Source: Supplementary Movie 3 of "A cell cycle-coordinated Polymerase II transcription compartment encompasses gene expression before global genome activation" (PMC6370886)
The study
The authors inject fluorescently tagged antisense morpholinos that bind the 5′ ends of chosen native RNAs, so that transcripts can be filmed in living early zebrafish embryos without transgenic reporters. They use this to study gene expression around the stages before global genome activation.

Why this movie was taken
It follows two sets of early expressed genes in the same embryo. Red is a Cy5-tagged morpholino against primary miR430 microRNA transcripts; green is a set of fluorescein-tagged morpholinos against transcripts of a group of zinc finger (znf) genes. Both gene sets lie on chromosome 4. No separate chromatin marker is mentioned. Three panels, left to right: merge, ZNF alone, miR430 alone. Confocal (Zeiss 880, Fast Airyscan), from the 128-cell stage. The description gives one frame per 158 s, but the printed clock runs to about 1 h 53 min over 69 frames, nearer 100 s each. Scale bar 20 µm.

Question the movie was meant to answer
Where and when do the miR430 and znf signals appear in the cells, and how do their positions relate to each other?

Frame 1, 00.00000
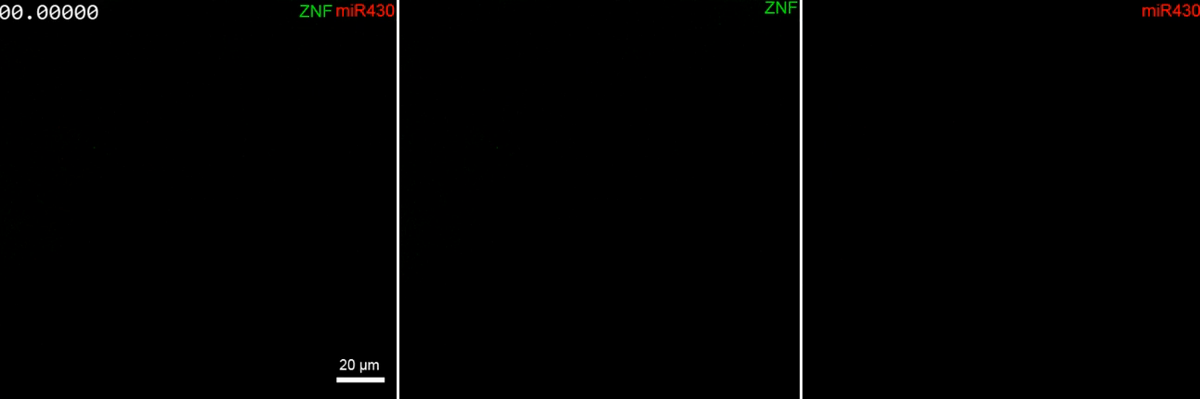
The blastoderm at the 128-cell stage is a cap of large cells dividing almost in synchrony, about every 15 minutes, alternating DNA replication and mitosis with little or no gap phase. Maternal RNA and protein run these cycles while most of the genome stays silent. From other work, the repeated miR430 genes on chromosome 4 are among the first to escape this silence, helped by maternal factors such as Nanog, Pou5f3 and SoxB1, and their microRNAs later help clear maternal messages. Many znf genes also lie on chromosome 4, so the two sets could be active near each other in one nucleus.

The tagged morpholinos diffuse freely and should form a bright focus only where many target transcripts gather, as at an active gene cluster. Two homologous chromosomes could give up to two foci per nucleus, and mitosis should interrupt them.

At this moment neither RNA has accumulated detectably: the miR430 channel is dark, and the ZNF channel holds only barely perceptible traces with no distinct focus. The genes may be silent, the cells may be in mitosis, transcripts may be too few to see, or almost no tissue may lie in this section, since not even unbound probe outlines a cell. The frame cannot separate these.

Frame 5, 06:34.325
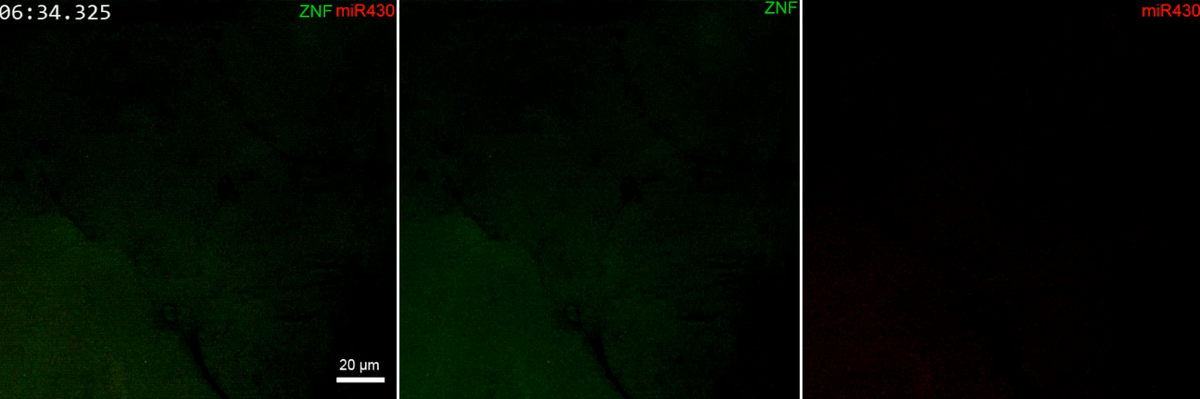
The blastomeres are coming into the optical section, filled with unbound probe; neither gene set is visibly active yet. From about 3 min, diffuse ZNF-probe signal appears in one cell and then extends across its neighbours, which become separated by dark, probe-free clefts. A domed blastoderm rising as its cells change shape would produce this spread, though focus drift could too. The initial darkness therefore says little about gene silence.

The first cell to appear remains brightest in the ZNF channel, and the faint miR430-probe haze is concentrated there too. Two different probes rising together suggests that this cell lies deeper into the section or inherited more of the injected mix, rather than transcribing more. One or two faint round patches, in the upper-right cell and at the lower edge of the first cell, are probably nuclei just taking up probe at the start of interphase. Neither probe forms a distinct focus, so transcripts are absent or too few to detect.

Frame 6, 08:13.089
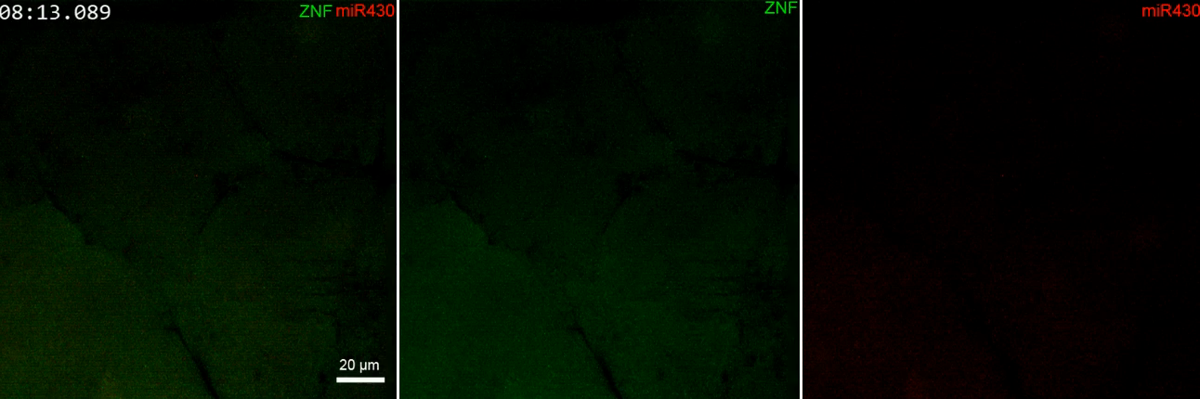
More blastomeres, and now their nuclei, are coming into the section, still with no sign of transcription. Across the dark cleft from the first bright cell, the neighbour's cytoplasm brightens with ZNF probe, and a faint miR430-probe haze now fills it too. Two unrelated probes rising together throughout a cell report more probe-filled cytoplasm in view rather than new RNA. This supports the earlier depth explanation, and the first cell need not have inherited much more of the injected mix.

The borders around this cell also sharpen: a narrow gap now runs from the pocket where several cells meet, and another cleft separates it from the cells beyond. The section is probably passing below the cells' curved tops as the blastoderm rises, although cell rounding or focus drift could contribute.

Faint round patches enriched in probe mark interphase nuclei in several cells, most visible in the upper-right cell, at the lower edge of the first cell and toward the right. No lasting focus forms inside them, so at this moment these nuclei appear silent or below detection.

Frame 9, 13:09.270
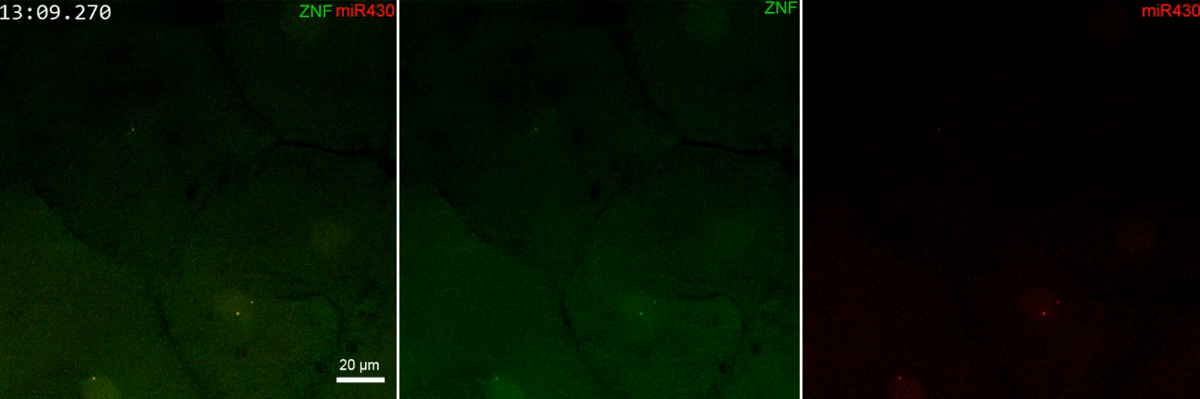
Individual blastomeres are now transcribing: the nuclei strengthen as round patches enriched in both probes, and bright foci then form within them. The patches precede distinct foci, with faint points by about 11:30 and clear ones by 13:09. This order fits interphase nuclei taking up probe, then nascent transcripts gathering at their genes until enough probe binds to be seen.

One nucleus holds two unequal miR430 foci about 7–8 µm apart, as expected if both chromosome 4 homologues are active, while two other cells show one each. ZNF signal coincides with these foci at this resolution, suggesting that both gene sets are expressed in a shared neighbourhood; fluorescein and Cy5 are spectrally far apart, making bleed-through unlikely. Another nucleus has haze but no focus, perhaps because its genes lie outside the section or lag in activation.

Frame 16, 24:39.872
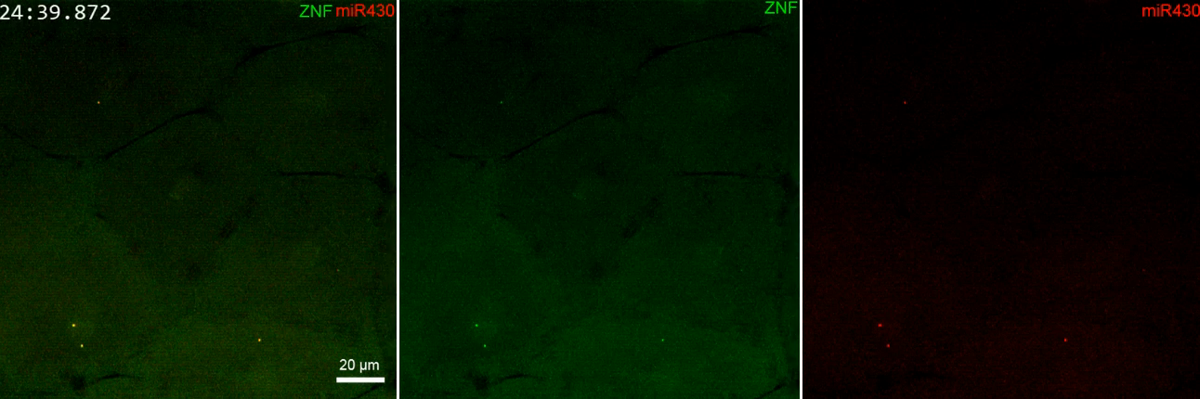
The blastomeres have gone through mitosis, yet their transcript foci survive it. The nuclei lose their miR430-probe haze by 14:47, as expected when the nuclear envelope breaks down. From about 21 min a new cleft crosses the large upper-left cell, and by 23–24 min faint nuclei lie about 45 µm apart on its two sides, roughly equally far from where the parent nucleus was. These are probably daughter nuclei entering a new interphase, although chromosomes are not labelled.

That cell's single focus stays visible throughout and ends up with only one daughter; the other's nucleus has none. In the lower-left cell a second focus appears by 16:26, and the pair parts from about 4 to 8–9 µm, one focus lying on the faint new nucleus and the other beyond it. In the bottom cell both foci drift and one, then briefly both, leave view. Foci that outlast the nucleus and are shared unequally are probably transcript clusters released from their genes rather than active loci, which should pass to both daughters.

The nucleus that earlier had haze alone shows a faint focus from 14:47, after its own haze is lost, favouring late detection over inactivity. ZNF and miR430 stay together at the brighter foci, so the two RNAs appear to remain in the same clusters.

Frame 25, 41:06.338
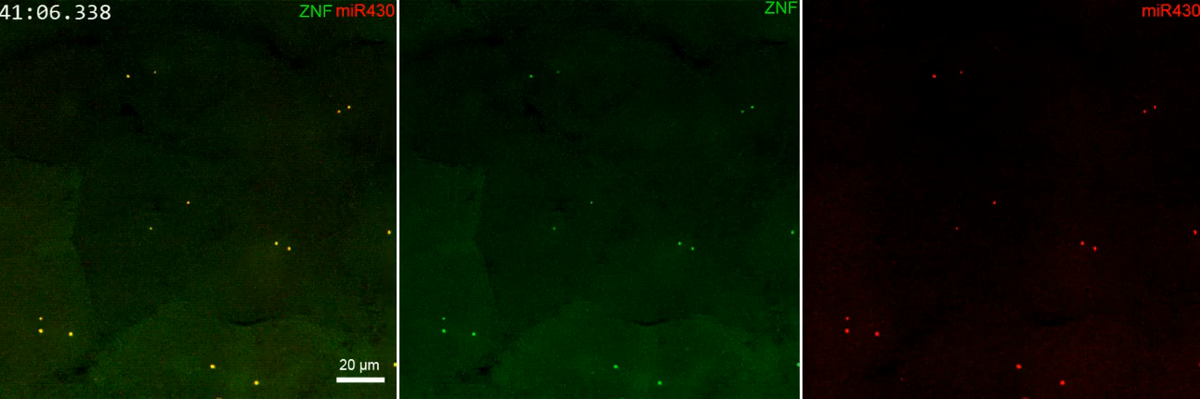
Most cells in view now make both transcripts in a new, more active interphase, then divide again. The nuclei, already hazy by 26–28 min, gain weak foci by 31:14 that brighten into clear, mostly paired foci by 34:31, as expected for two homologous chromosome 4 loci. The central cell loses its haze first, by 32:53, and most others by 36:10, about 20 min after the previous loss in the same lineages, with nuclear-envelope breakdown its probable cause. ZNF and miR430 coincide at nearly every focus, so both sets probably switch on together in one neighbourhood.

The bottom cell's older focus lies outside its re-formed nucleus at 31:14 while new foci appear within, as expected of released RNA; in other work miR430 transcription bodies disassemble with the nuclear envelope (PMC11021188).

Paired foci then move apart with mitosis-like timing. The central cell's pair spreads from about 3–4 µm to 6, 13 and 19 µm by 41:06, and the bottom cell's from 6 to 19 µm in one frame as a furrow begins between them. Each side receives one focus, whereas two separating homologues should give two per side, so the spindle is probably carrying released transcript clusters, though chromosomes are unseen.

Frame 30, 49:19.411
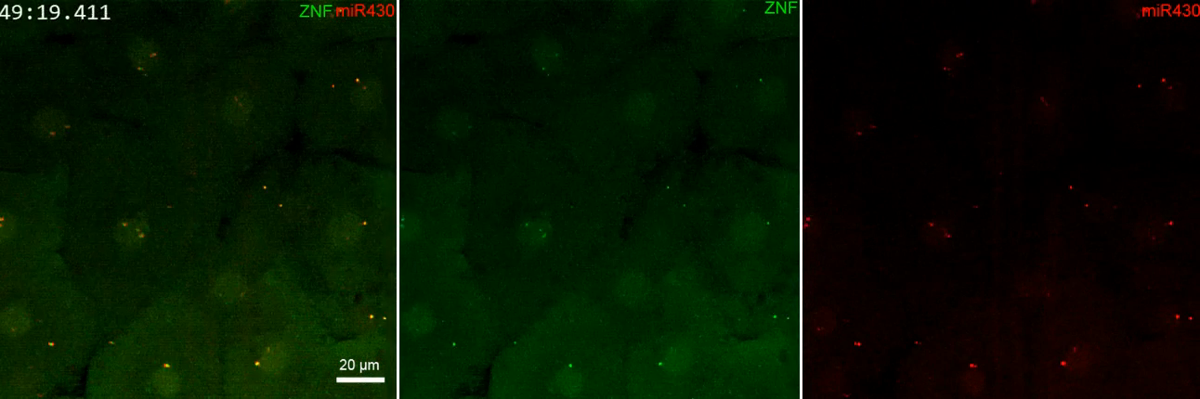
The blastomeres complete their division and start another interphase, with both gene sets switching on again. Two daughter cells, each with one focus, replace the bottom cell, and new clefts partition the tissue elsewhere. Faint nuclear patches return from about 42:45, strengthen by 47:40 and now mark about ten nuclei. In the central lineage haze last returned at about 23 min, so the rhythm is about 20 min, somewhat slower than the expected cycle.

Two kinds of foci now coexist. Older foci persist at or beyond the edges of the re-formed nuclei; one pair sits well outside any nucleus, having drifted about 20 µm and spread from 6 to 10 µm. These are probably transcript clusters released at mitosis and lingering in cytoplasm. New foci, several paired, form inside nuclei by 47:40–49:19. There miR430 is clear while ZNF is weak or undetected, so my suggestion of simultaneous activation needs qualifying: miR430 may accumulate first, or its probe may simply be easier to detect.

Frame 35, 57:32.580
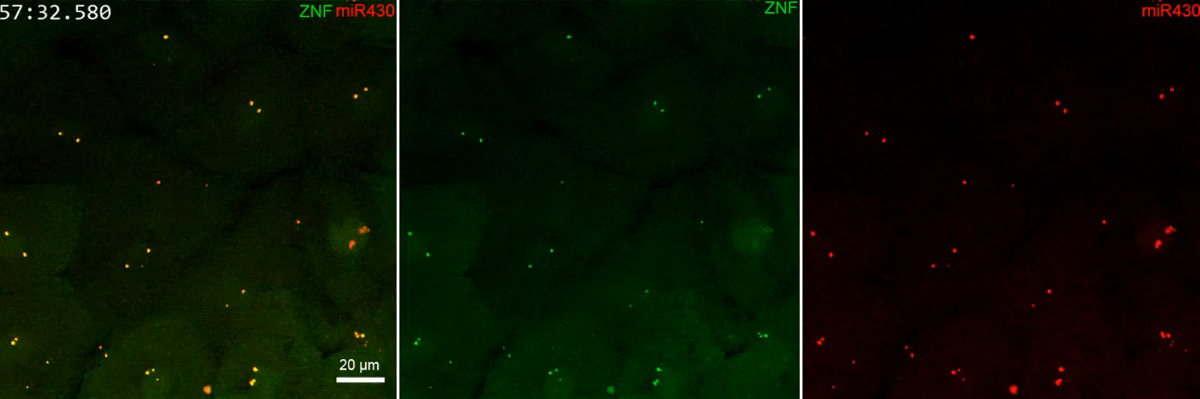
Across the blastoderm, nuclei appear to be entering mitosis in sequence after a productive interphase. Nuclear haze disappears first around the central-left cell, by 52:36, then in most lower cells by 55:53, as expected for nuclear-envelope breakdown passing through a slightly asynchronous tissue. The order repeats that of the previous round, and each group follows its own last loss, at about 33 and 36 min, by close to 20 min, so cycling continues steadily, although chromosomes remain unseen.

Before losing their haze, the nuclei brighten and enlarge their mostly paired miR430 foci, and ZNF signal catches up at many of them, usually in the same place. That fits earlier or more easily detected miR430, followed by co-accumulation in a shared neighbourhood. Several foci then become compact points that persist without a visible nucleus, perhaps as transcripts leave the genes and cluster.

One nucleus near the right margin keeps its haze at 57:32 and builds two large, irregular miR430 foci with comparatively weak ZNF. Its longer interphase probably allows more miR430 RNA to accumulate; an older neighbouring cluster may also contribute to one focus.

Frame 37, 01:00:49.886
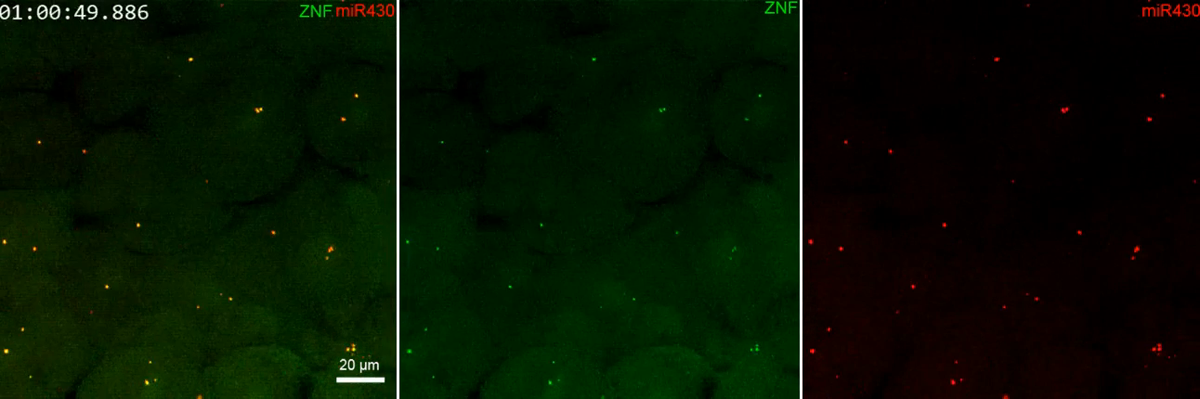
Much of the tissue is now in mitosis, and the last nucleus has followed. The slow nucleus near the right margin loses its haze by 59:11, as expected for nuclear-envelope breakdown. Its two large miR430 foci shrink to compact points and close from about 7 to 3–4 µm apart, with ZNF detectable at both. Chromosome condensation, perhaps with congression, would explain this.

Elsewhere, paired foci move apart as in the previous division: the central-left pair goes from about 11 to 23 to 28 µm, fast then slowing, and the upper-left pair from 8 to 14 to 19 µm. The timing is anaphase-like, but each side again carries a single focus, whereas two separated homologues should give four. The spindle is therefore probably parting released transcript clusters between daughters, though unresolved chromosomal loci remain possible.

ZNF and miR430 travel together in most pairs. Cells look rounder and clefts sharpen, consistent with division. The bright bottom-right pair vanishes after 59:11, probably by leaving the section. No nuclei have re-formed clearly.

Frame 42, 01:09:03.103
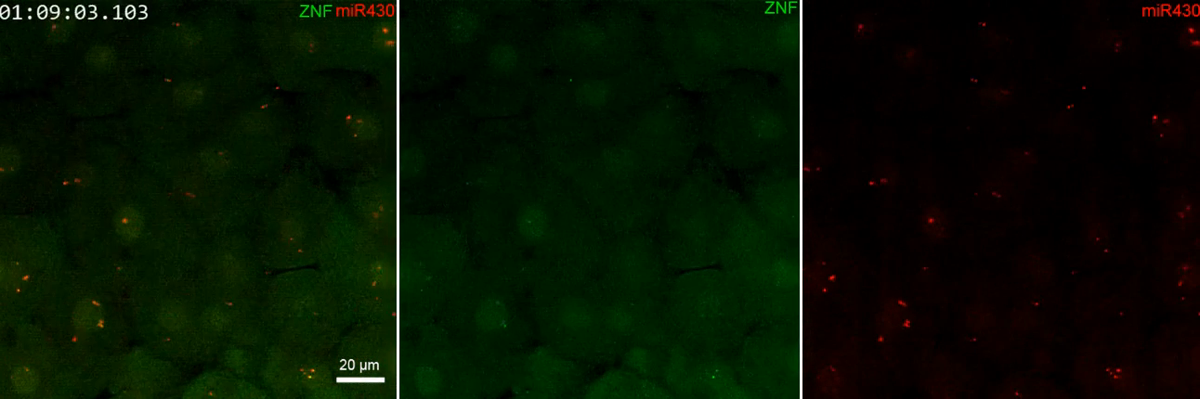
The daughter blastomeres are leaving mitosis and starting to transcribe miR430 again. Nuclei regain probe haze first in the central-left daughters, faintly by 01:02:28, about 20 min after the previous return there, and some 15–20 nuclei show it by 01:09:03. The brightest central-left nucleus now holds a clear miR430 focus with little distinct ZNF, repeating the earlier lag in ZNF detection.

The slow cell near the right margin shows division best. Its clusters part from about 4 µm to 10, 20 and 27, then level off near 30 µm, and by 01:07:24 a narrow cleft, probably the new daughter boundary, lies between them. Two foci go to one side and one to the other, and the two lie at or just beyond the edge of a re-forming nucleus. This unequal sharing favours released transcript clusters carried into the daughters over segregating chromosomal loci.

Most inherited foci keep miR430 but lose much of their ZNF signal, which falls from about 0.4 to 0.1 of the miR430 signal in these 8 min. ZNF transcripts probably disperse or decay sooner; bleaching is a weaker explanation, since the diffuse ZNF-probe signal holds steady and nuclear haze is rising.

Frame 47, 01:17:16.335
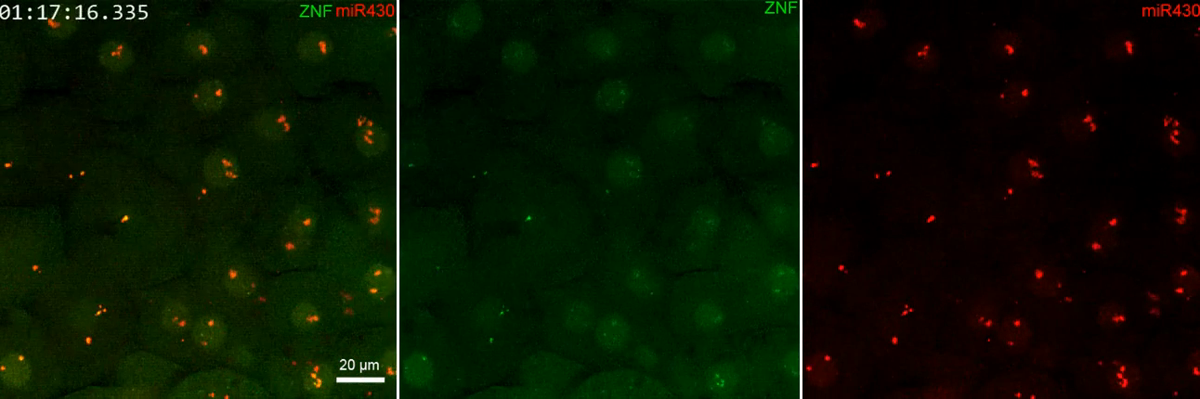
The blastoderm is in a strongly productive interphase, while its first cells are already leaving it. Some seventeen nuclei build miR430 foci from faint points at 01:09–01:10 into large, irregular bodies by 01:17. This growth inside nuclei fits many transcripts collecting at the active cluster, while one weak pair outside any nucleus nearly fades, as expected if released RNA disperses or decays, though it could also leave the section. Alleles need not start together: in one lower nucleus the second focus appears about 2–3 min after the first. At right, an elongated hazy patch with a focus at each end resolves into a brighter and a dimmer part, so it is probably two overlapping nuclei. Another pair merges into a rod, then resolves into two lobed domains, perhaps neighbouring homologues or replicated loci.

ZNF again lags, reaching only small, weak points in most nuclei, many beside or within miR430 foci.

The central-left cell loses its nuclear haze by 01:15:37, with its focus compacting and ZNF bright there, and a lower-left cell follows. That is about 23 min after the same area's previous loss, versus about 20 in the two cycles before, suggesting cycles are beginning to lengthen toward the mid-blastula transition.

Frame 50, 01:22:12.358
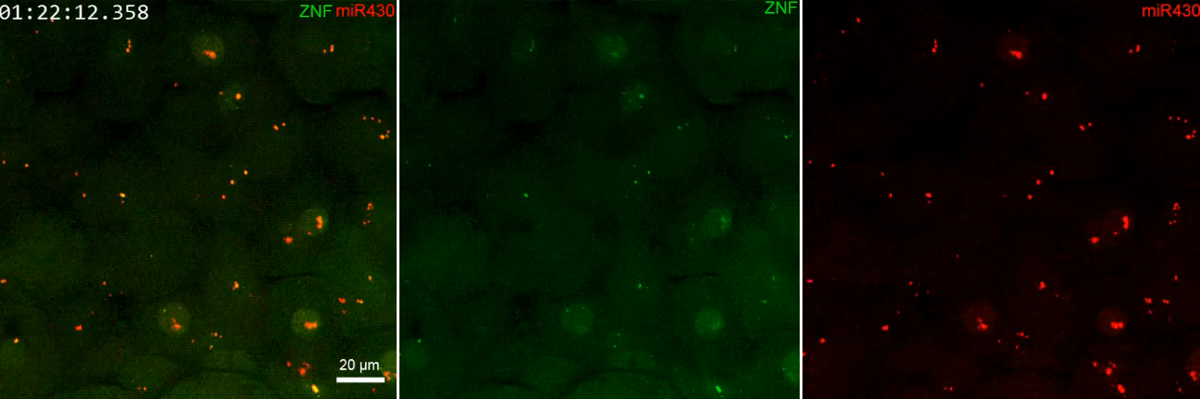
Mitosis is now probably spreading through most of the blastoderm, ending this burst of transcription. Most of the hazy nuclei lose their probe haze between 01:18:54 and 01:22, several minutes after the central-left cell, leaving about four clearly hazy. One of these holdouts is a daughter of the cell that was slow in the previous round: it sits on its side of the cleft formed at that division and is still in interphase 23 min after its mother's haze loss, so slow timing may be passed to daughters.

As haze fades, large miR430 bodies shrink and break into small, round points, as expected if transcription stops, transcripts leave the genes and chromosomes condense. One two-lobed body becomes a close pair by 01:20:33, then parts from about 2 to 6–7 µm within 100 s. ZNF is evident in both points but not clearly in an older miR430 cluster beside them, consistent with ZNF fading sooner from released clusters. Spindle forces or drift could separate the pair; chromosome segregation is unproven.

The remaining hazy nuclei keep large miR430 bodies with ZNF foci inside them or alongside, so continued interphase probably sustains expression. Cell-to-cell timing is thus increasingly uneven.

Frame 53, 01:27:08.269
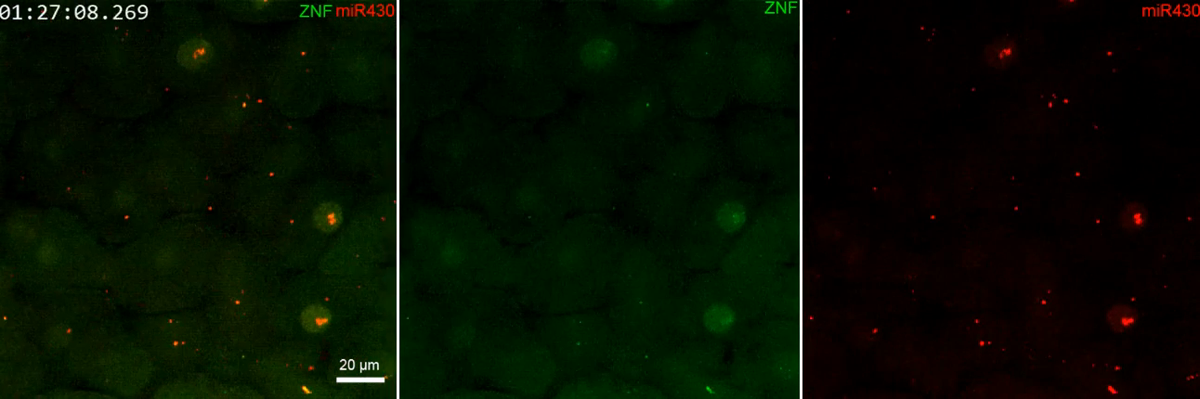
The blastoderm is splitting into out-of-step populations: a few cells prolong a transcribing interphase while most pass through or leave mitosis. Three nuclei keep their probe haze and large miR430 bodies, often two-lobed, as expected if transcripts still accumulate at adjacent active loci. The lower-central nucleus drops out, its haze weakening through 01:25:29 and gone by 01:27, leaving a compact pair of points, probably after nuclear-envelope breakdown.

Elsewhere, released miR430 clusters break into smaller specks and fade. One beside the lower-right nucleus splits into several by 01:23:50, with mostly a single point left by 01:27. Because the hazy nuclei stay bright, focus drift alone is unlikely; dispersal or decay without new synthesis fits better. ZNF points outside nuclei nearly disappear, and ZNF foci within the hazy nuclei become less distinct against their haze.

Faint nuclear patches return on the left, about 10 min after the first haze loss there, suggesting daughters entering interphase, still without clear new foci.

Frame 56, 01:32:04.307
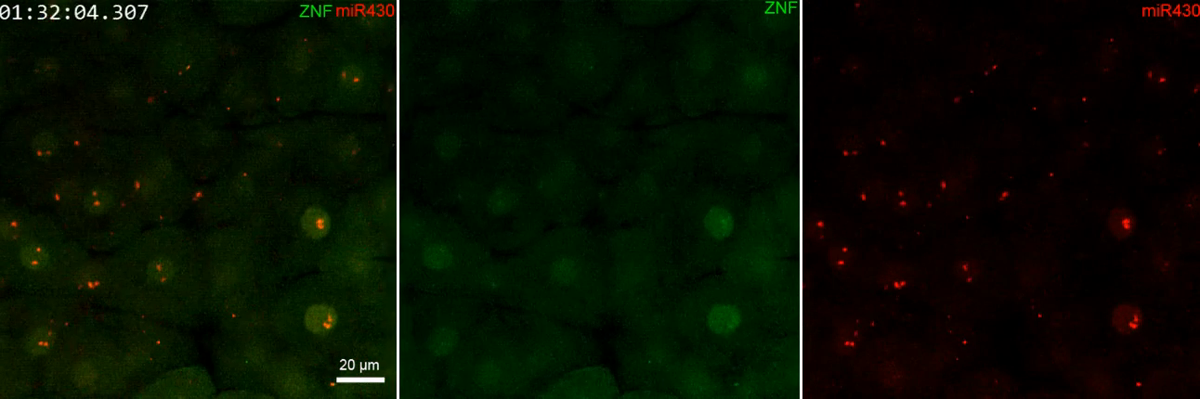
On the left of the blastoderm, the daughter cells have entered a new interphase and are switching miR430 on again. Their nuclei hold faint miR430 haze or specks at 01:28:47, distinct foci by 01:30:25 and brighter ones by 01:32. Many foci are paired 2–6 µm apart, as expected for two active homologous loci. Neighbouring cells start within about 3 min of one another, and the older extranuclear specks mostly fade or stay small, so these foci are probably new synthesis. ZNF probe enriches the same nuclei but forms no clear foci, repeating the miR430-first order.

The upper hazy nucleus leaves interphase by 01:28:47: its haze goes, and its large miR430 body becomes a compact pair with faint ZNF, then small separated points, as expected for nuclear-envelope breakdown and transcript release.

Two right-hand nuclei persist with large miR430 bodies, outlasting neighbours that lost their haze by 01:22 by about 10 min. The lower one, the slow cell's daughter, is swelling from about 11.5 to 12.7 µm across in 5 min, consistent with a lengthened interphase. Their ZNF foci stay weak against the haze.

